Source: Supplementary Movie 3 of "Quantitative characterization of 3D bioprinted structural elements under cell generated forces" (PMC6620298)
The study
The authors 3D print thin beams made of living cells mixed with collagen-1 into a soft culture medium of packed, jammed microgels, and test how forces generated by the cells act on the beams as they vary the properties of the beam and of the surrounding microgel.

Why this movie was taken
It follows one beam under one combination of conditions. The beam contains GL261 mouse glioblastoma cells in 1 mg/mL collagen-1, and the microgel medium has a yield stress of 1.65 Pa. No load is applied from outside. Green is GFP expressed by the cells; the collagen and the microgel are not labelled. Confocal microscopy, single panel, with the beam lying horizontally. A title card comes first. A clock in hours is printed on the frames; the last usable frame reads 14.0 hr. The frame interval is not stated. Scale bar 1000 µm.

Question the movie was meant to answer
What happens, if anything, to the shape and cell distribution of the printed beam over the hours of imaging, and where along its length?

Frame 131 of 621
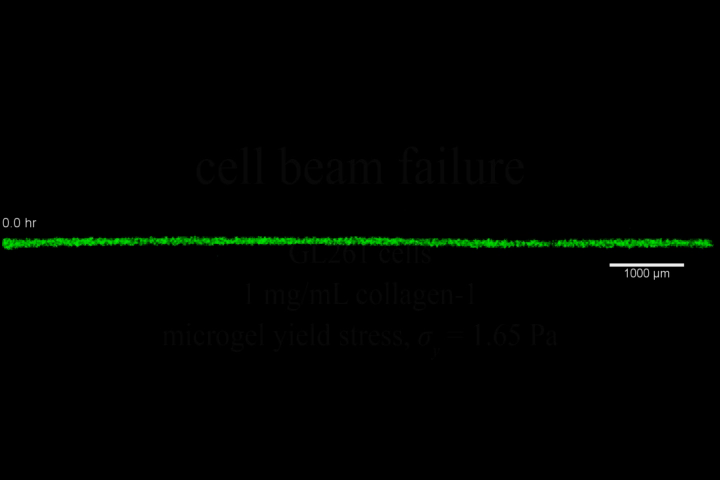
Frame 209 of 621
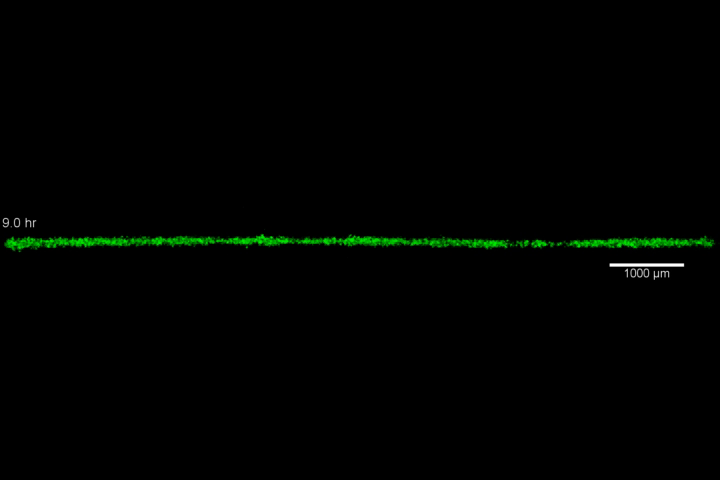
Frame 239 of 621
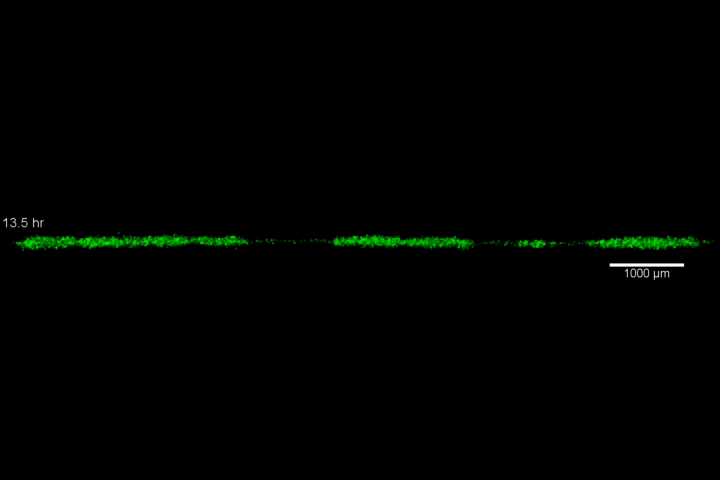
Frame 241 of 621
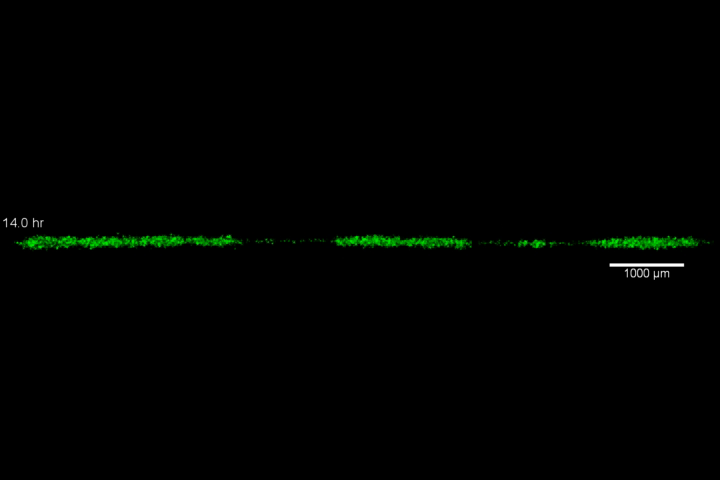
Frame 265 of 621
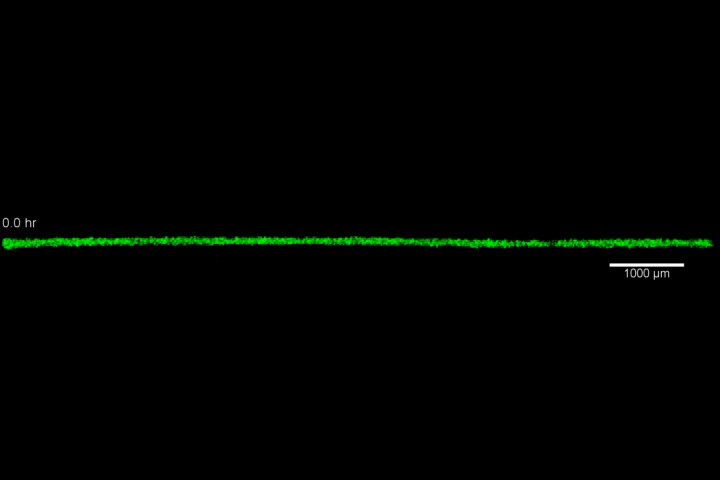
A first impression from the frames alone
The shortest fragment hardly contracts although it has the least microgel to slip against. Frames: the roughly 0.4 mm island becomes isolated between two gaps and then keeps nearly the same place and length to 14.0 hr, while the much longer segments shorten and thicken. Established mechanics: if microgel grip acts along the surface, total resistance grows with length, so a short fragment of the same material should shorten most easily. Inference: the island's contractile stress is lower, perhaps because it is thin, cell-poor, has torn or depleted collagen, or has less viable cells; or slack threads still hold it from both sides. Contraction may need a minimum cell density or thickness.

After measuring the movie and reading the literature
A small broken-off beam piece stops shrinking
When one printed strand of brain-tumour cells and collagen pulled itself apart, the three long pieces shortened by about a quarter over five hours, while the single small piece left between two breaks stayed where it was and kept its length to within the limits of measurement; the cause is untested.

Untested first: collagen was not labelled, no thread was cut, no viability stain was used and no fragments of set size were printed. The movie shows what happened to one island; it cannot show why.

A printed strand of glioblastoma cells in weak collagen tears into three long pieces and one small island between two gaps. The first reader said the island, with least microgel to slide against, hardly contracts. For 1 of 1 islands, the pixels support this after isolation. From 9 to 14 h its dense core stays 12 px (0.16 mm) long and the whole island (0.36 mm) changes by +1 to +2%; same-size windows in the 3 long pieces shorten by a median of 25%. The long pieces thicken and the core does not. Island edges move under one pixel. A synthetic 25% shortening was recovered and a 10% one missed, and 5% of small windows in the long pieces also failed to shorten.

One correction: while still attached, the core shortened by about 10% and widened as material beside it stretched. It stopped; it was not inert.

A minimum cell density, one of the reader's suggestions, fits poorly. Long-piece windows as dim as the core shortened 20-38%, and dim windows shortened at least as much as bright ones, although distance from the tip is a confound. The island's share of GFP did not fall after isolation.

I favour a leftover of a failing neck: cells stranded in microgel with little continuous collagen. The island arose in one of the thinnest, dimmest stretches, and gap cells nearest it barely move. The paper's 25 µm mixed layer is large beside so narrow a piece. Against this, the core looked nearly normal at 9 h, some mid-gap cells elsewhere drift 2-4 px, and the strand on the island's right kept lengthening. That last point favours the main rival, threads pulling equally from both sides.

The premise that short pieces contract most easily agrees with the paper for intact beams: 1 mm beams contract, 30 mm beams do not. Its contraction balance has no length term and this medium is near the stability limit, so a local stall is no contradiction.

The paper calls the products 'small contracting segments' and, in what I read, measures no fragment. None of the 3 other movies has an isolated fragment; a thin attached tail in movie 2 does retract. Eight searches found no match. What remains new is one small exception in one beam.

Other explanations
Held by threads from both sides (about 30%). For: cell strands persist in both gaps to 14 h; the strand right of the core lengthened (5.3 to 8 px); both neighbours retreat and the net island shift is under 1 px, as balanced pulls would give. Against: cells next to the island hardly move after 11 h; static tension is not excluded. Untested.
Microgel yield or size limit (about 15%). For: the paper's balance, sigma_cell x phi = strain x E + sigma_y (Eq. 14), has no length in it, and 1.65 Pa is close to the 1.95 Pa limit above which beams stay unchanged. Against: the core had already shortened in the same microgel; neighbours with similar GFP still contract. Untested.
Too few or less viable cells (about 7%). Against: in 31 non-overlapping windows of the 3 long segments, windows dim at 1 h contracted as much or more (Spearman +0.48 between signed strain and GFP, p=0.006). The six dimmest (648-783 GFP per px, bracketing the core's 693) shortened 20-38%. Confound: strain also tracks distance from the tip (+0.45, p=0.011), so the two are not separated, and neighbouring windows are not independent. Viability untested.
Early completion (about 3%). For: early shortening. Against: 9-18% is less than the 27-28% median that long-segment windows reached by 14 h.
Tracking or drift artefact: a hidden 25% shortening is excluded by the injection test; a hidden 10% is not.

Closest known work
PMC6620298 (source, opened) is the nearest: same beam and breakup, and a length test in which short beams contract. It differs in that the test used intact printed beams of 1-30 mm and no fragment is tracked. Left as new: one 0.2-0.4 mm fragment that stopped contracting while its neighbours went on, an exception to 'small contracting segments'.
PMC6629071 (opened in passages): floating collagen gels contract faster and after a shorter lag at higher cell density; whole gels of stromal cells and fibroblasts, no fragments.
PMC6702460 (opened in passages): 14 µL collagen gel contraction assay; small constructs contract, but far larger than this island and without microgel.
PMC9731703 (title and opening only, not opened): mentions non-uniform shrinkage of printed tissue in support material. Eight searches found no paper on a non-contracting fragment of a broken cell-collagen beam; they cover only titles and abstracts of open papers.

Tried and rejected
Forward tracking near gap edges jumped between segments, so backward tracking from 14 h was used, and the left segment was cut at x 200 after a tracking failure. One run returned no output and one crashed halfway; both were repeated. Cell-density threshold: disfavoured as the main cause by density-matched windows, with tip distance as an unresolved confound. Preferential signal loss after isolation: not seen. 'Hardly contracts' corrected to 'stopped', because of the early core shortening.

